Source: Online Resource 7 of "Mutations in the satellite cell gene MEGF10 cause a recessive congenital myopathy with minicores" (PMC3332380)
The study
The authors look for the genetic cause of an inherited muscle disease in a family, using linkage analysis and whole genome sequencing. They then test a candidate gene, MEGF10, by injecting zebrafish with splice-blocking morpholinos against megf10 and examining body shape, movement and muscle.

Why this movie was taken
It is the uninjected wild-type reference for a set of movies that also covers fish given a standard control morpholino and fish given megf10 morpholinos. The fish is 4 days post-fertilization, received no injection and is tested for its response to touch. Single greyscale panel, apparently transmitted light at low magnification; no fluorescent marker or colour code is described. A small scale bar is at bottom left, but its value is not readable or stated. No clock is printed, and the frame interval and the tool used for touching are not given. About 85 of the 144 frames are distinct, so some repeat.

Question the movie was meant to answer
What do the body shape and movement of an uninjected fish look like at this age, and how does it respond, if at all, to touch?

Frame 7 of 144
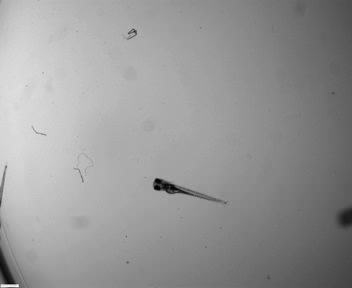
This 4-day zebrafish larva carries a complete touch-to-swim circuit, and the experiment asks whether its muscle can deliver the output. In zebrafish generally, Rohon-Beard neurons and, increasingly by this age, dorsal root ganglion neurons sense touch on the trunk and tail, while trigeminal neurons cover the head. Their signals reach hindbrain reticulospinal cells, including the Mauthner cell, whose crossed axon drives motor neurons on one side while the other side is inhibited. Myotomes on that side shorten together against the notochord, bending the body into a C; spinal circuits then alternate left and right to swim. Fast fibres power the burst and superficial slow fibres sustain gentler swimming, so weak or disorganised muscle would blunt the response even if sensation were intact.

Here the larva is unbent: both pigmented eyes show at the head, the belly is compact around what remains of the yolk, and the trunk tapers straight to the tail tip. That implies balanced left and right muscle tone and a well-formed axis, without curvature or obvious swelling. The blurred dark object beyond the tail is probably the touching tool, not yet in contact, so this looks like the pre-stimulus state, although one frame cannot prove stillness.

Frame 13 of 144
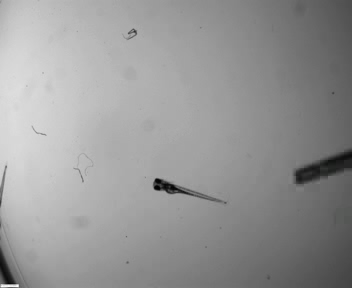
The larva stays at rest while the tool comes closer, so its escape circuit has not fired. Its head, trunk and tail tip hold the same place and line as before, with no bend on either side, which strengthens the earlier reading of a quiet pre-stimulus state. The dark object is now clearly a rod, its end still about one body length from the tail, so skin touch neurons have probably received no direct contact.

The approach could still reach the fish as water movement, sensed by lateral line hair cells, or as a moving shadow seen by the eyes. Neither has produced a visible response. In zebrafish larvae generally, the Mauthner cell has a high firing threshold and swimming comes in short bouts separated by rest, so stillness here need not mean weakness. It gives a baseline: a bend that begins at contact could be attributed to touch more confidently.

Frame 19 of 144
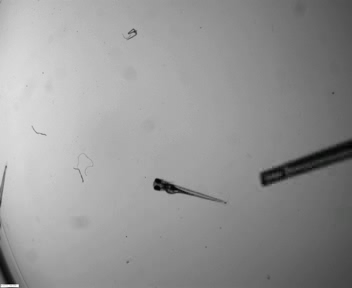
The larva's escape circuit is still silent although the rod has halved its distance, to about half a body length from the tail. The head, trunk and tail tip keep the same position and line, so neither side's myotomes have produced a lasting contraction. Frames 13 to 18 repeat one image, so the advance is a single step seen in the new picture at frame 19, and the movie does not show whether the rod paused before it.

Skin touch neurons remain uncontacted. The rod's sharper edges suggest it has also dropped toward the fish's focal plane, but a speck beside the tail keeps its place, so there is no sign that moving water has reached the hair cells of the posterior lateral line. Sight of the rod is the likelier input so far, and it has not driven a visible swim. A twitch that began and ended between the two images would have been missed.

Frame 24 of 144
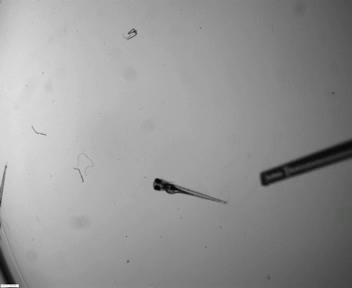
The larva's state is not sampled again here, because frames 19 to 24 repeat one image while compression clears. Head, trunk, tail tip and rod are therefore identical, and this cannot count as the larva staying still or the rod waiting.

The sharper picture does confirm the last reading: the body is straight, the tail lies in line with the trunk, and the rod end is about half a body length away. Larval zebrafish escapes are usually scored as responses beginning within 100 milliseconds of the stimulus (PMC8503961), but with the time between images unknown, that limit cannot be applied to this step.

The skin touch neurons have no contact to report, and nothing yet tests muscle strength.

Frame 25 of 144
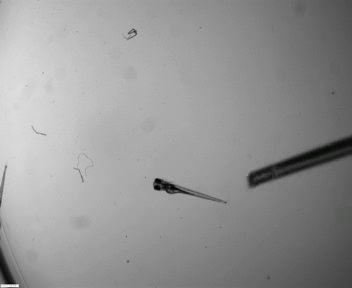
The larva's escape circuit remains silent as the rod takes another step. Its head, trunk and tail tip hold the same line, with no bend toward either side, while the rod closes from about half to roughly two-fifths of a body length from the tail. Touch neurons in the tail skin still have no contact to report.

This is the third new picture since the rod came clearly into view, and the larva lies in the same place in each, so the approach alone has not displaced it. The speck beside the tail has not shifted either, so water movement, the cue for posterior lateral line hair cells, is not evident. The missing bend cannot show that the fish ignored this step, because a response could still follow it or could have passed between images. Muscle strength remains untested.

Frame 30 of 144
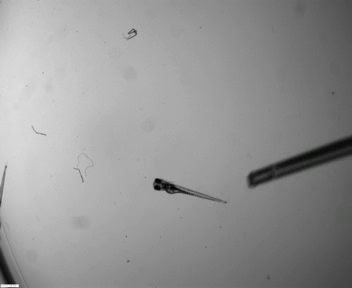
The larva shows nothing new, because frames 25 to 30 repeat one image. Its straight head, trunk and tail, and the rod about two-fifths of a body length away, are the same moment seen with less compression, so whether the fish answered the latest step stays open.

Across the separate images so far, the larva has kept its place through successive steps of the approaching rod. A nearby object therefore seems a poor trigger for it, although brief movements between images are not excluded. Its touch neurons still have no contact, and its muscle has not been asked for a burst, so this stillness says nothing about strength.

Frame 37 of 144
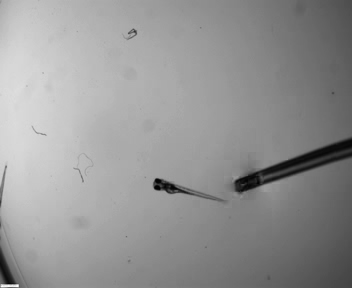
The larva's escape circuit stays silent as the rod closes to about one-fifth of a body length from the tail and probably meets the water. Shading appears around the rod end in the new image at frame 31 and persists in the next one at frame 37, which looks like a meniscus, so the earlier steps were probably made in air. Head and trunk hold their line in both images, so neither side's myotomes show a contraction. The tail tip looks faint in the current frame, but compression and refraction near the rod could explain this, so it is not evidence of a flick.

Surface contact may be the larva's first real mechanical input, one that posterior lateral line hair cells could detect through moving water. No clear response follows by the next image. Skin touch neurons still have no visible contact, and muscle strength remains untested.

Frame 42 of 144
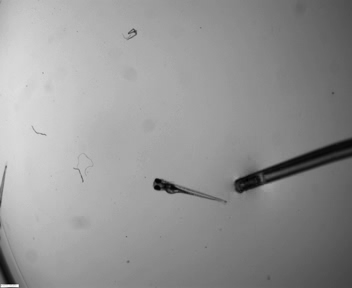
The larva is seen at the same moment as in the last note, because frames 37 to 42 repeat one image while compression clears. The tail tip now shows distinctly and in line with the trunk, so its earlier faintness was an image artefact rather than a flick.

The clearer picture also shows the speck beside the tail slightly displaced from its place before the rod met the surface, by about 3% of a body length. The water has therefore probably begun to move near the tail, although the image could also be shifted a little by the curved surface. If the water moved, lateral line hair cells could have been deflected, but the head and trunk keep their line and no escape has been triggered by this image.

The gap between rod and tail is still about one-fifth of a body length, so skin touch neurons have no visible contact and burst strength is untested.

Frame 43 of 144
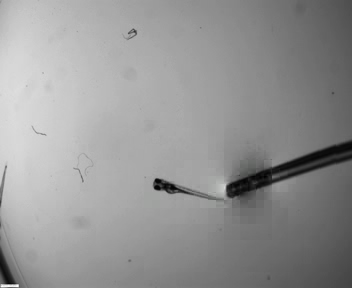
The larva has not clearly responded as the rod closes on its tail. Head and front trunk stay in place, and the tail keeps its line except at the very tip, which seems to curve toward the rod. That curve amounts to less than 2% of a body length and lies inside coarse compression blocks and the bright meniscus, so it is not good evidence that myotomes on that side have shortened.

The rod end now almost meets the tail tip in projection, so touch neurons in the tail skin may be about to be stimulated, but contact is not visible and the rod may lie above the fish. A full C-start in zebrafish also swings the head, and this head has not turned. Head rotation or displacement next would show that the circuit has fired and begin to test muscle strength.

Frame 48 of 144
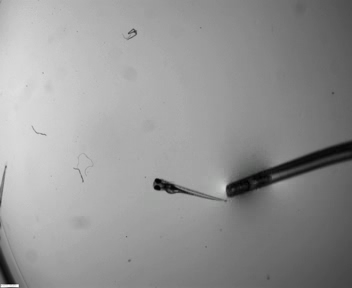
The larva has not escaped: it lies nearly straight with the rod end almost at its tail tip. Frames 43 to 48 repeat one image, so this is the same moment with the compression cleared, not a tail that bent and then recovered. Head, belly and trunk are where they were before the step, and the tip lies within about 1 to 2% of a body length of its former place. A tiny deflection by moving water is possible, but a fired Mauthner circuit should have turned the head and displaced the body.

In projection only a sliver separates rod and tail, but their depths are unknown, so the rod may lie above the fish. Touch neurons in the tail skin have probably not been effectively pressed, though contact too light to recruit the reticulospinal neurons would look the same. Burst strength remains untested, and the stillness is no sign of weak muscle.

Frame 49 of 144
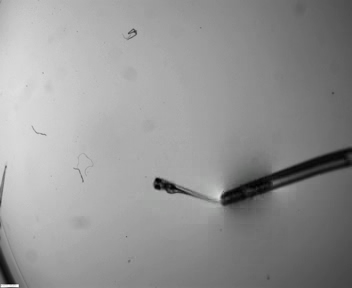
The larva is being pushed: its whole body has yawed about 3 degrees around the head, carrying the tail away from the rod by about 3 to 4% of a body length. The rod has advanced by a similar amount and its end now covers the tail tip, making this the likeliest moment so far for skin touch neurons to be stimulated. Because the trunk turns as a nearly straight piece and the head barely shifts, this looks passive rather than a myotome contraction, which would curve the body.

A direct push is one explanation. The speck beside the tail moves in the same direction by about as much, so water driven ahead of the rod could also have carried the tail, and overlap in projection does not prove contact. Either way, touch neurons or lateral line hair cells now have a plausible input.

No escape is visible yet. Head rotation or displacement next would show that the circuit fired.

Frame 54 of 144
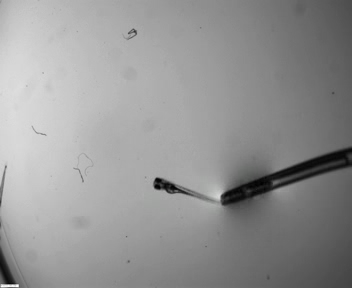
The larva is seen at the same moment as in the last note, because frames 49 to 54 repeat one image. Its unchanged head, belly and yawed trunk, and the rod over its tail tip, therefore say nothing about whether an escape was delayed, and they do not show the rod at rest. The eyes look sharper only because compression has cleared.

What the clearer picture supports is the earlier reading of a passive turn: the trunk is displaced from the rod but stays nearly straight, without the strong one-sided curve of a C-start. In frog tadpoles, Rohon-Beard neurons fire mainly at the onset of skin indentation and adapt quickly, and the equivalent zebrafish neurons probably behave similarly, so a fresh movement against the skin would be a good trigger. Burst strength is still untested.

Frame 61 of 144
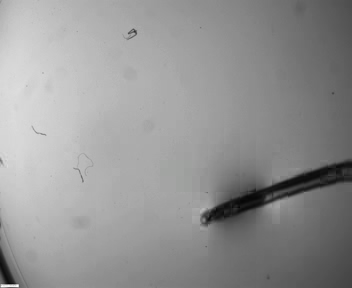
The larva has now escaped: its touch-to-swim circuit fired and its muscle carried it out of the field. In the image held from frame 55 to 60 the rod pushes further and the still nearly straight body yaws another 5 degrees, taking the tail about 6% of a body length further from the rod. The nearby speck moves much less this time, so direct contact is the best explanation and touch neurons are the likeliest trigger. By the next image, at frame 61, the rod has swept on and the fish is gone, at least about one and a half body lengths to clear the nearest edge.

The C-bend, tail beats and path fall between these two images, so Mauthner involvement remains inference. In the control-morpholino movie of the same set, one image catches the escape as a blur containing more than one tail swing, so these images are too slow to resolve the bend.

The tapered object at the field edge, shaped like a larval tail, has also vanished, and a short dark tip at a new angle appears close to its place. In zebrafish larvae, touch near the tail usually sends the fish forward with little turning (PMC4904276). The tested fish was pointing toward that edge, so the new tip may be its tail.

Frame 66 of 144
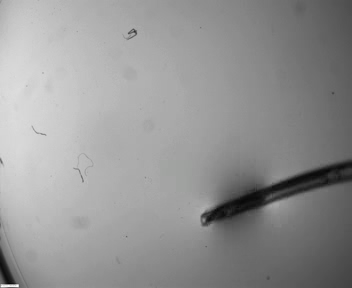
The larva is out of view, but frames 61 to 66 repeat one image, so they add no time and cannot show how long it stays away. They do sharpen what followed the sweep: the water where it lay is empty outside the rod, and its escape was displacement rather than a small twitch in place.

In zebrafish larvae generally, a touch-evoked C-start is followed by a bout of alternating tail beats and then a glide to rest. Whether this fish is still swimming or has stopped cannot be told from one image.

The small dark tip at the field's edge is clear, and narrows toward the water the larva left. It lies within about half a body length of where the fish's heading would cross that edge, and in the control-morpholino movie a similar tip is left at the edge just after the fish swims out. It could therefore be the tested larva's tail, though no eye or trunk shows and another larva is possible. Endurance, tail-beat rate and recovery of posture are not tested.

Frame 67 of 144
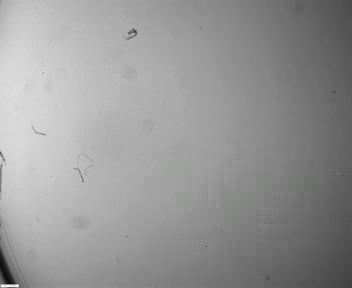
The larva is still out of view, and the rod has now been lifted out or pulled away, so its touch trial is over. With the rod gone, the water where the fish lay is open and clearly empty, ruling out that the fish was hidden beneath the rod. This strengthens the earlier reading that its myotomes produced real displacement.

At the field's edge, the dark tip reaches slightly further into view, and a second narrow strip has appeared below it. The second strip lies almost where the tapered object lay before the escape and points the same way, so the same neighbour has probably slipped back into view after briefly leaving it. The fixed debris has not moved, so the dish itself did not slide. Two larval tails, one of them possibly the tested fish, would fit. Water drawn along by the sweep and the departing rod could have moved them passively, since a few loose specks shift too. With no eye or trunk visible, I would not call this a second swim bout.

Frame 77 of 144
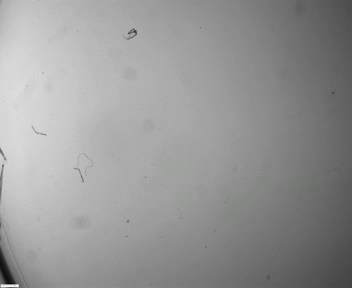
The tested larva has not been seen in full since the rod was withdrawn, so its escape still reads as lasting displacement. With no eye or trunk in view, its muscle shows nothing new: it may be resting, as zebrafish larvae generally do after a touch-evoked bout, or still swimming elsewhere.

At the field's edge the two dark strips edge slightly further into view, and the lower one now shows a narrow tip with a darker end, like the tail tip of the tested larva before the touch. Larval tails remain a good reading of both, although I see no tail beat. A few loose specks also shift while the fixed debris stays put, so residual water movement probably carries the strips. Active swimming would normally shift a larva much further from one image to the next, so if these are larvae they are probably resting. Neither can be identified for certain as the tested fish.

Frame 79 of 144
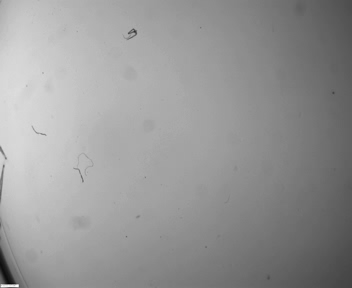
The tested larva is still out of view two frames later, so its escape remains a lasting displacement, and there is nothing new on muscle strength, endurance or swimming posture.

The two strips beside the dish wall creep only slightly further into view, keeping nearly the same gap and angle. Neither bends or beats, so no myotome contraction can be read from them. Their small shared shift fits slow drift better than swimming, which supports the last note's passive reading, although two resting larvae carried by water would look the same.

One loose speck moves much further than the strips, and a few fainter ones shift in a different direction, while the larger debris stays put. Suspended particles in lingering eddies would probably behave this way, with the fixed pieces resting on the dish bottom. The eddies could come from the rod's withdrawal or from a larva swimming out of view, and these frames cannot separate the two.

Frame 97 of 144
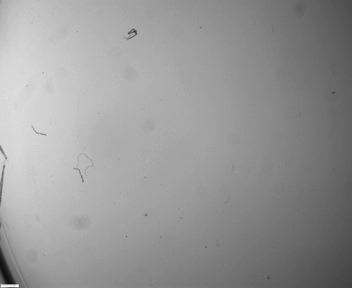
The tested larva has not swum back into open view after another eighteen frames, so its escape remains a lasting displacement. Its muscle shows nothing new: the fish may be resting, as zebrafish larvae usually do between bouts, or swimming elsewhere.

The two strips at the field's edge have nearly stopped creeping and hold the same gap and angle, with no bend or beat. The lower one widens and darkens away from its dark tip until the edge cuts it off, and both have the faint end beyond the tip seen on the tested larva's tail. That fits larval tails at rest better than the thread-like fragments on the dish bottom, though neither body can be seen.

The loose speck that moved so far before now drifts only slowly, changing outline as if turning, while a few fainter ones shift or fade. The eddies are therefore probably dying away. No fresh surge crosses the field, so there is no sign of vigorous swimming close by, although a larva farther off could go undetected.

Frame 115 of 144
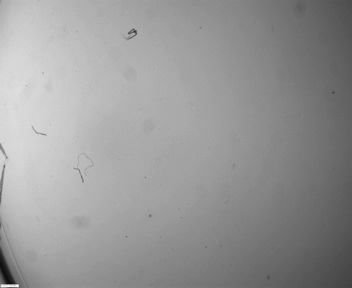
The tested larva has still not swum back into open view eighteen frames later, so its touch response remains a one-way displacement, with no new evidence on endurance, tail-beat rate or recovery of posture. Zebrafish larvae at this age generally swim in bouts separated by rest, so a fish that has stopped beyond the field need not be fatigued, but its absence cannot show that it is resting.

The water it left keeps settling: the loose speck drifts only a fraction of a larval body length, in small steps, and no surge crosses the field to suggest a swimmer nearby. At the field's edge, the upper strip comes very slightly further into view while the lower one holds. Neither bends or beats. Movement this slow suits passive drift far better than myotome contraction, so if these are larval tails, their owners are at rest.

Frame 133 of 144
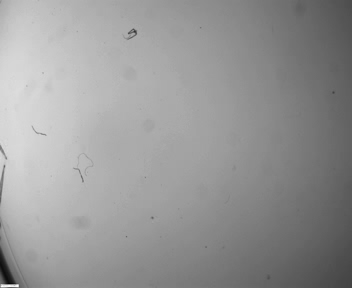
The tested larva does not swim back into open view in these eighteen frames, so its touch response still stands as one burst that carried it away. No myotome activity can be seen, and its absence cannot separate rest from swimming elsewhere or show how well it recovers posture or sustains effort.

The water it left is nearly still. The loose speck keeps drifting slowly in one direction, by only a small fraction of a larval body length, and no surge suggests a larva swimming close by. The upper strip at the field's edge sits marginally further back, while the lower one holds. The slight advance I reported in the last note has therefore not continued, and it was probably passive wobble or image flicker. With no bend or beat, the strips fit larval tails at rest; their tapered shape still argues against debris without excluding it.

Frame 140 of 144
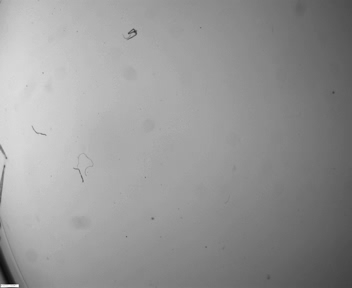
The tested larva is not seen in open water for another seven frames, so no new muscle activity can be read. The water it left is almost still: the loose speck creeps only a tiny distance, and no surge suggests swimming nearby. The two strips at the field's edge hold their place with no bend or beat, as resting larval tails would; the upper one, which appeared with the escape, could belong to the tested fish.

As the uninjected reference, this fish therefore offers a straight, compact body at rest and a single displacement out of the field between two successive images, as the rod swept past. Together these support an intact touch-to-swim circuit and muscle able to produce a strong burst. Because no whole fish returns to view, rest cannot be separated from continued swimming, and the movie leaves tail-beat rate, endurance and recovery of posture untested. Comparison with morpholino-injected fish would rest mainly on resting shape and on whether touch produces a similar escape.

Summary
In a 4-day zebrafish larva, touch neurons in the skin excite hindbrain and spinal circuits, and these make the left and right myotomes bend the body against the notochord. The circuit is known from other work; this movie shows only its output.

The footage is a series of separate images, each held for six frames, so stillness can be judged only from one image to the next. From frames 7 to 42 the larva lies straight in every image while the rod steps closer; the rod seems to meet the water at frame 31. In the image of frames 43 to 48 the rod almost reaches the tail tip, with no clear bend. At frame 49 the rod overlaps the tip and the straight body yaws about 3 degrees away from it; at frame 55 it yaws about 5 degrees more. Both turns look passive. By the next image, at frame 61, the rod has swept on and the larva has left the field, covering at least about one and a half body lengths. The rod is gone by frame 67, and no whole larva is seen again through frame 140. No clock is given, so speed cannot be calculated.

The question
The movie answers partly. Body shape is clear at low magnification: the uninjected fish has a straight axis, two pigmented eyes, a compact belly and an evenly tapering tail, with no curvature or obvious swelling. It shows no clear spontaneous movement before touch, though brief movements between images would be missed. It does respond to the rod, vanishing between two successive images after its tail is pushed, which supports working sensation and muscle capable of a strong burst. Water flow may have contributed. The control-morpholino fish filmed in the same way also swims off after the rod reaches its tail. The movie does not show the C-bend, tail beats, path, endurance or posture afterwards, and it cannot show muscle structure.

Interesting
1. The larva was still in place after the first push of its tail, when a nearby speck moved about as far, and left after a second push that moved the tail well beyond the speck. Direct skin contact may therefore be the effective trigger, with water flow too weak alone, but a slow response to the first push is possible. Confidence is low to moderate. High-speed filming with a side view and a force-controlled probe, with calcium imaging of touch neurons and lateral line ablation, would separate these.

2. A tapered strip first appears at the field's edge in the image where the larva vanishes, near where its heading would cross that edge. In the control-morpholino movie a similar tip is left after the fish swims out. The strip may be the tested larva's tail at rest, which would fit forward swimming after a tail touch (PMC4904276). Confidence is low to moderate. Wider-field tracking would settle it.

3. A neighbouring object with the same taper and dark tip as a larval tail left the field in that same image and was back almost in place by frame 67. A second larva may have been startled or carried by the water disturbance. Confidence is low. High-speed filming of pairs, with and without lateral line ablation, would test this.

